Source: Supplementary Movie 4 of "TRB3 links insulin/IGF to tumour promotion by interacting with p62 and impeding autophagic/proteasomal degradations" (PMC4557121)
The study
The authors use human cancer cell lines and mice to ask whether and how TRB3 links insulin/IGF to tumour development, including any effect on autophagy. In this experiment, HepG2 human liver cancer cells carrying a control shRNA or one of two TRB3 shRNAs are compared, with or without IGF-1.

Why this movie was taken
It is the control-shRNA, IGF-1-treated condition (100 nM, 12 h) of a six-movie live-imaging set. Cells were infected with adenovirus carrying the tandem reporter mRFP-GFP-LC3, and treated 24 h later. LC3 marks autophagic vesicles; GFP is quenched in acidic compartments while mRFP persists. Spots that are both red and green (yellow in overlay) are read as autophagosomes, red-only spots as autophagolysosomes. Single panel, two-colour overlay. Frames were taken 5 s apart; 24 frames make about 2 min. No clock or scale bar in the frames.

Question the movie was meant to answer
In these cells, what colours are the LC3 spots, how abundant are they, and how do they move or change over time?

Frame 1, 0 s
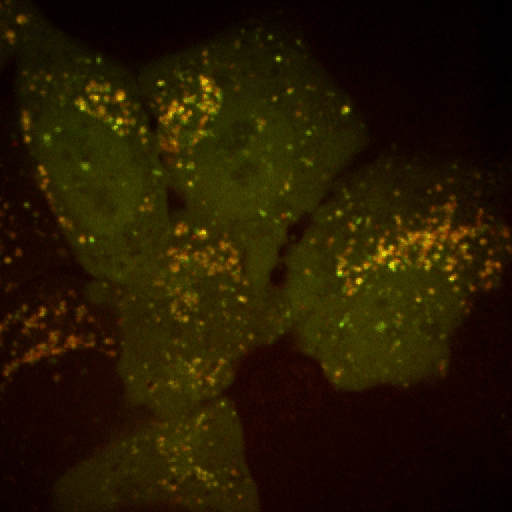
These HepG2 liver cancer cells carry LC3, the protein that is lipidated onto forming autophagosomes, fused to both mRFP and GFP. An autophagosome encloses cytoplasm and fuses with lysosomes; in starved cells it typically moves toward the microtubule-organising centre to meet them, although acidic ones were commoner at the periphery in another tandem-reporter study (PMC8732932). Acid quenches GFP while mRFP persists, so the GFP-to-mRFP balance of each vesicle reports how far it has matured. Insulin/IGF signalling classically restrains autophagosome formation through mTORC1. This movie asks what the vesicles look like after 12 h of IGF-1 with TRB3 present.

The cells already hold many LC3 vesicles, dozens in most of them, packed beside the nucleus, probably near the microtubule-organising centre, with others scattered outward. Most carry both fluorophores, at about three-quarters of the GFP-to-mRFP ratio of the free cytosolic reporter, and clearly mRFP-only spots are few. Clustered vesicles lean toward mRFP and several scattered ones are GFP-rich, but a chain along the left-hand cell's outer rim leans toward mRFP at least as much, so acidity does not simply rise inward. Unlipidated reporter fills cytoplasm and nucleus, sparing probable nucleoli. One neighbour has little of this pool; its vesicles stand out as mRFP-leaning, but their own balance matches the clusters of the other cells.

Such retained GFP suggests that vesicles are accumulating before full acidification, perhaps through slow fusion or weak lysosomal acidity. Brisk formation or clumping of overexpressed LC3 could contribute, and one frame cannot measure flux.

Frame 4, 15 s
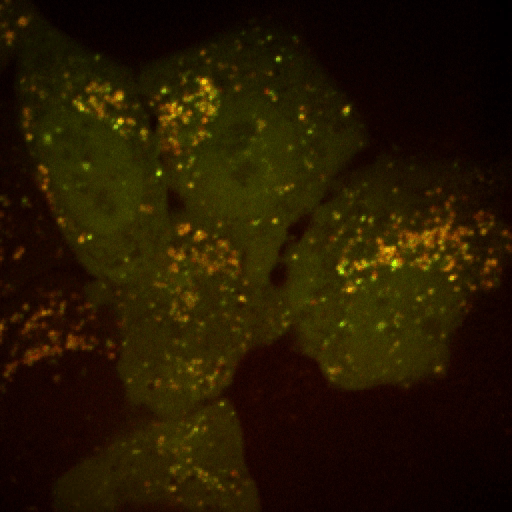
The vesicles split into two behaviours: clusters beside the nuclei hold their arrangement with slight jostling, while some scattered vesicles make short runs, probably carried by dynein or kinesin along microtubules. In the upper cell, several peripheral vesicles change position between frames, while a bright GFP-rich one near its edge stays put. Tethering or crowding might hold the clusters in place.

These runs affect how colour is read. An adjacent mRFP spot and GFP spot near the intercellular gap at 0 s gives way by 5 s to one spot carrying both, and similar pairs appear elsewhere among mobile vesicles. The likely reason is that a vesicle moves between the two channel exposures, though two touching vesicles remain possible. Some of the few mRFP-only spots noted earlier may therefore not be acidified; colour is safer in stationary vesicles.

Those mostly keep both signals, with no clear wave of GFP loss. Fifteen seconds is too short to judge maturation, so stalled fusion remains unproven.

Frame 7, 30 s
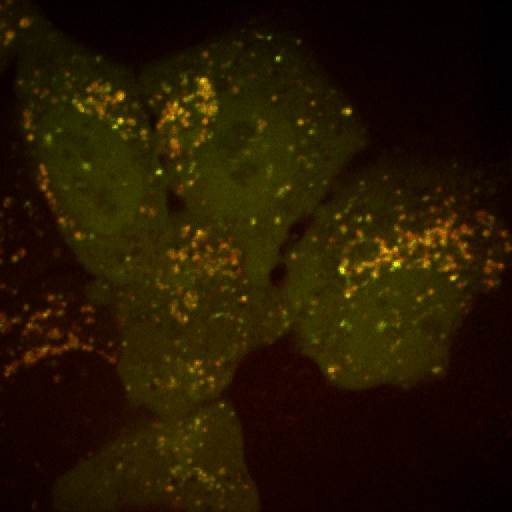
The perinuclear clusters are looser than they first seemed, because vesicles shift within them. In the right-hand cell, vesicles at the cluster's inner end now outline a pocket that has held few vesicles since 0 s, while much of the rest stays packed. This weakens my suggestion that tethering or crowding fixes clusters in place; microtubule motors probably rearrange vesicles along such borders. In the dim neighbour, mRFP-leaning vesicles extend their arc along what is probably the nuclear edge.

In the upper cell, a travelling vesicle that carried both signals in one spot at 10 s passes a stationary neighbour with its mRFP image ahead of its GFP image at 15 and 20 s, again favouring movement between channel exposures over maturation. A nearby two-vesicle group becomes one bright spot by 25 s, but fusion, overlap or departure of one vesicle would look alike. Thin GFP-rich streaks appear in the central cell and beside the right-hand cell's nucleus. The latter keeps its place from 25 to 30 s, so a brief tubule or a row of vesicles is at least as likely as a fast vesicle smeared during exposure.

Stationary vesicles, including the bright one at the upper cell's edge, still retain GFP. Transport is clearly active, so a general halt in movement cannot explain the accumulation, though fusion or acidification may still be limiting.

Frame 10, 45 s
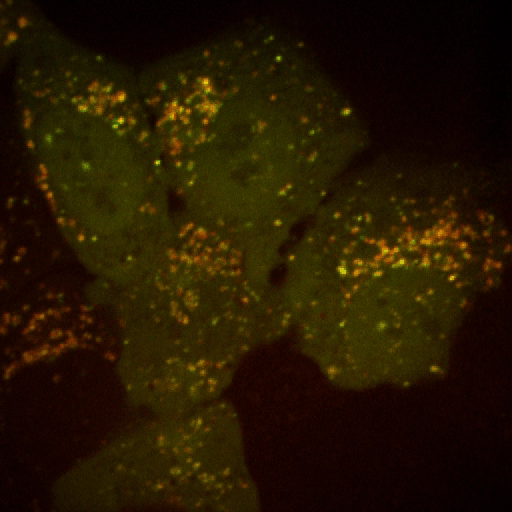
The vesicles keep rearranging without visibly maturing as a population. The vesicle-poor pocket inside the right-hand cell's cluster stays open through 45 s while vesicles shift along its border, so something may be holding that space, perhaps an unlabelled organelle. The mRFP-leaning arc in the dim neighbour opens a gap at its inner end. In the central cell, the GFP-rich streak shortens into a compact spot at 40 s and is elongated again, at a new angle, by 45 s, staying in nearly the same place. That argues against a fast smeared vesicle and favours a short tubule or a turning pair.

A GFP-rich vesicle in the lower part of the upper cell fades by 40 s while its neighbour barely changes. Acid quenching should leave an mRFP spot, and only a faint GFP-leaning smear remains, so the vesicle probably left focus or moved away.

Nearby, a two-part structure keeps its GFP-rich and mRFP-leaning ends in the same order for most of the interval. Motion between exposures does not easily explain that. It is more likely two touching vesicles of different acidity, perhaps docked, though no fusion is seen.

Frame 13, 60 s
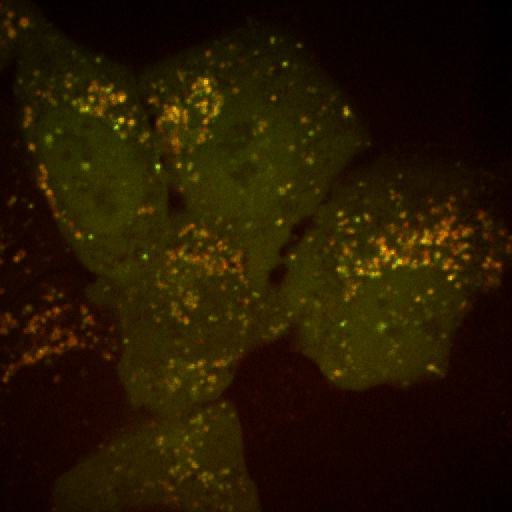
The vesicles keep being transported and regrouped while their acidity, as far as colour can show, barely shifts. In the upper cell, gaps open inside the perinuclear cluster, leaving a curved row of vesicles along its nuclear side, although the cluster as a whole does not spread. In the right-hand cell, the tight GFP-rich group at the cluster's inner end disperses into separate spots from 50 s. GFP persists in many of them, so these vesicles were probably pulled apart by motors rather than consumed.

At the right-hand cell's inner edge, a vesicle with both signals through 50 s appears as side-by-side mRFP and GFP spots at 55 s and carries both again by 60 s, again favouring motion between exposures. In the upper cell, an elongated structure compacts into one dual-labelled spot by 55 s; overlap, rotation or fusion could explain this.

The bright vesicle at that cell's edge changes outline but keeps its GFP, perhaps because it is a turning pair. After one minute, vesicle encounters are frequent but clear GFP loss is not, though full maturation may take longer.

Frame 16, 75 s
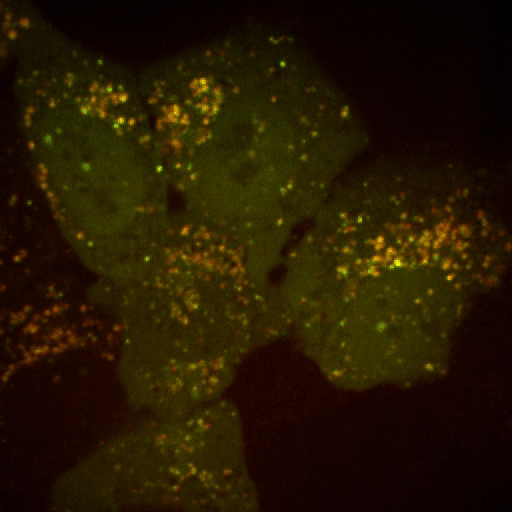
The vesicles keep meeting and regrouping, and the cells still show no population-wide GFP loss. In the upper cell, the curved row on the cluster's nuclear side is still separate at 75 s, with only its lower end drawn back toward the rest, so the internal opening has largely lasted. In the right-hand cell, a spot carrying both signals on the cluster's nuclear side regains from 65 s the brightness it had before 45 s. Vesicles converging there or moving back into focus would explain that recovery better than new LC3 recruitment.

At that cluster's inner end, a compact GFP-rich spot becomes a short arc at 65 s, then draws together by 70 to 75 s. Vesicles passing one another could produce this, as could a brief tubule or attempted fusion.

The bright vesicle at the upper cell's edge still keeps its GFP after 75 s, as do several stationary vesicles in the left-hand cell. They therefore resist acid quenching over this period, but slow maturation and a true block remain indistinguishable.

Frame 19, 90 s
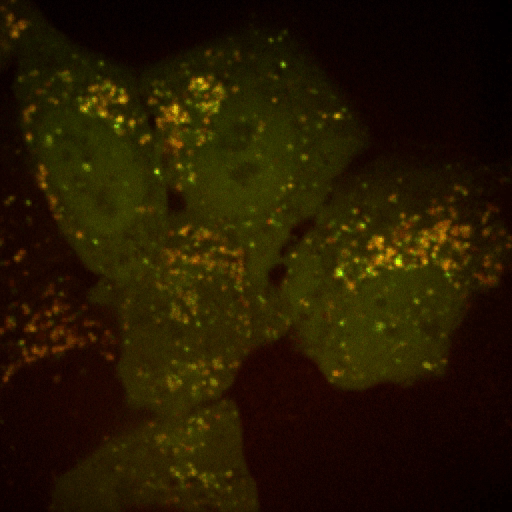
The vesicles are still being carried and reorganised rather than losing GFP together. In the central cell, the mRFP-leaning vesicles, a loose network at 75 s, line up from 80 s into a row across the cell and another at its side. Microtubule tracks would explain such alignment, though the cytoskeleton is unlabelled.

In the upper cell, a dual-labelled vesicle near the intercellular gap holds still through 85 s, then shifts by 90 s and appears as side-by-side mRFP and GFP spots, mRFP ahead. This stop-then-run pattern fits motion between exposures better than acid quenching, though a touching pair could separate.

The bright structure at that cell's edge separates between 75 and 80 s: a dual-labelled spot moves inward and leaves a small GFP-rich companion behind, and an mRFP-leaning vesicle lies on its other side at 90 s. It was therefore probably a pair, and the spot's slight shift toward mRFP need not mean acidification. In the right-hand cell, vesicles begin to enter the long-empty pocket from 80 s, while a GFP-rich spot at the cluster's inner end brightens by 90 s and an adjacent patch clears, again without clear maturation.

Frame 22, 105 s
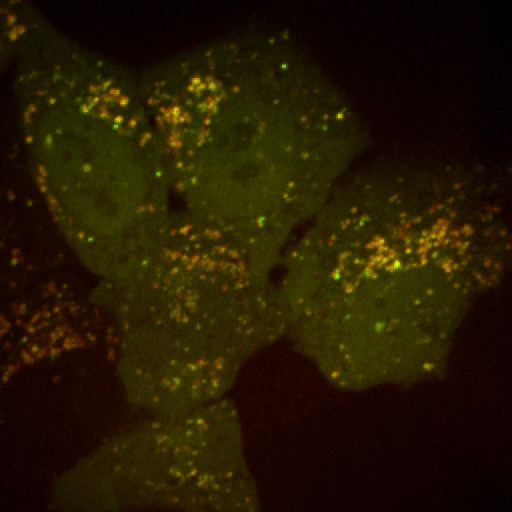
The vesicles keep regrouping, and the clearest colour changes run toward more GFP, the opposite of acid quenching. In the upper cell near the intercellular gap, the side-by-side mRFP and GFP spots swap order by 95 s, then give way to one compact dual-labelled spot at 100 s that is bright and GFP-rich by 105 s. A vesicle reversing direction between exposures and then pausing would explain the swap, while a GFP-rich vesicle arriving could explain the brightening. A turning pair is also possible.

The bright structure at that cell's edge again shows strong GFP, and the mRFP-leaning vesicle beside it has not merged, further evidence that its earlier shift was not acidification. Free reporter throughout the field has also gained GFP relative to mRFP, by about a tenth since 55 s, so small gains need not be vesicle chemistry.

In the right-hand cell, vesicles at the cluster's inner end hold an open loop around the patch that cleared by 90 s. This is a different place from the pocket outlined at 30 s, which vesicles have now partly filled. Motors may be moving vesicles from one border to another, or an unlabelled organelle may occupy the space. The central cell's side row begins to break up, so that alignment was brief.

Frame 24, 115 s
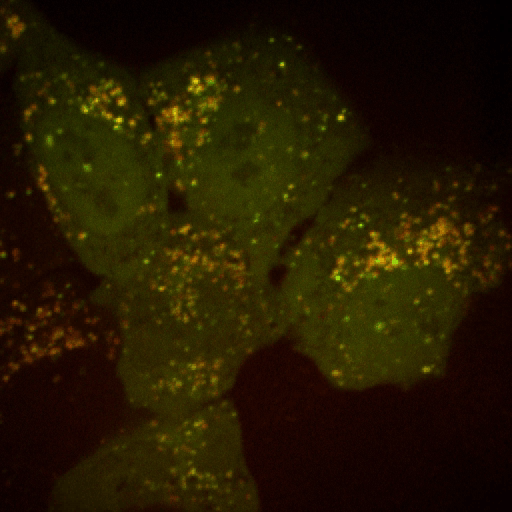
The vesicles end the two minutes still moving and regrouping, with no population-wide loss of GFP. In the upper cell, the spot near the intercellular gap that was GFP-rich at 105 s dims abruptly by 110 s, leaving faint GFP-leaning spots there and slightly farther off by 115 s. No stationary mRFP spot remains, so separation, transport or loss of focus fits better than acid quenching, and its earlier brightening probably reflected vesicles coming together briefly.

In the right-hand cell, a gap that had been deepening now leaves the cluster in two groups beside the nucleus, while GFP-rich vesicles persist on the open loop at its inner end. The central cell's row loosens into scattered spots, as do vesicles in the dim neighbour.

The bright vesicle at the upper cell's edge keeps both signals and its GFP-rich companion. Abundant, mobile, mostly dual-labelled vesicles fit incomplete acidification downstream of transport, but assigning this to IGF-1 or TRB3 needs the companion movies and a flux test.

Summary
These HepG2 cells hold a large stock of LC3 vesicles that are actively moved but, in two minutes, do not visibly mature as a population. LC3 marks autophagosomes, and GFP loss with persistent mRFP should report acidification, usually after lysosomal fusion. From 0 s, most cells hold dozens of vesicles, concentrated beside the nucleus and mostly retaining both fluorophores. Scattered vesicles make short runs, probably on microtubules, while clusters rearrange internally. The upper cell's cluster opens gaps by 60 s that largely last. The right-hand cell's cluster encloses a vesicle-poor pocket from 0 s that vesicles enter from 80 s, clears a different patch by 90 s and stands in two groups by 115 s. The central cell's vesicles align at 80 to 90 s, then scatter. Several vesicles switch between one dual-labelled spot and an mRFP–GFP pair. On average the mRFP image lies ahead of the GFP image along the direction of travel, so movement between channel exposures explains many pairs. Transport therefore works; incomplete fusion or weak acidification could explain the retained GFP, but neither is proven.

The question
Most LC3 spots carry both signals, so by the paper's reading autophagosomes predominate; only about 2 to 4% have lost most of their GFP relative to free reporter, although many clustered ones lean toward mRFP. Spots are abundant, with dozens in most cells and about 450 to 485 in the field throughout. They jostle in clusters, run at the periphery and regroup (30, 90 and 115 s), without a wave of GFP loss. A slow fall and rise in GFP affects the free reporter too, so it is not vesicle maturation. The movie answers the descriptive question fairly clearly but maturation only partly: motion confuses colour in moving vesicles, and two minutes is short. In another tandem-reporter study, some lysosome-marked vesicles were still neutral (PMC8732932), so dual-labelled vesicles may include fused ones. In the companion movies, the untreated control-shRNA cells are also mostly dual-labelled, whereas over half of the spots have lost most GFP in both IGF-1-treated TRB3-knockdown movies and in the one untreated knockdown opened. The contrast follows TRB3 rather than IGF-1, but it rests on one field per condition and is not a flux test.

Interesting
1. Three GFP-rich spots, two over the left-hand cell's nucleus and one over the right-hand cell's, hardly move from 0 to 115 s and are at least as GFP-rich as the free reporter. A fourth, nearer the right-hand nucleus's rim, shifts and dims from 100 s. The still ones might be nuclear LC3 bodies or aggregates rather than autophagosomes; GFP-LC3 nuclear puncta are reported in other cells (PMC13622259). That would weaken their use as evidence against quenching. Immobility: fairly sure; identity: unsure. Test with z-stacks, a nuclear-envelope marker and lipidation-deficient LC3.

2. The dim neighbour has little diffuse LC3 but many mRFP-leaning vesicles, whose arc along the probable nuclear edge at 30 s loosens by 115 s. Their GFP share matches clusters in the brighter cells, so they look redder mainly because little cytosolic GFP surrounds them. Lower reporter expression is the simpler explanation; more complete maturation has no support here. Test by relating expression to vesicle colour across many cells, with and without bafilomycin.

3. mRFP-leaning vesicles are not confined to the cell centre: a chain along the left-hand cell's outer rim has a GFP share as low as the clusters from 0 to 115 s. In HEK293T cells and astrocytes, acidic autophagosomes were also commoner at the periphery (PMC8732932), which might reflect outward transport after acidification. The colour is fairly sure; outward transport was not seen here. Test by tracking direction against colour with simultaneous channels and a lysosome label.

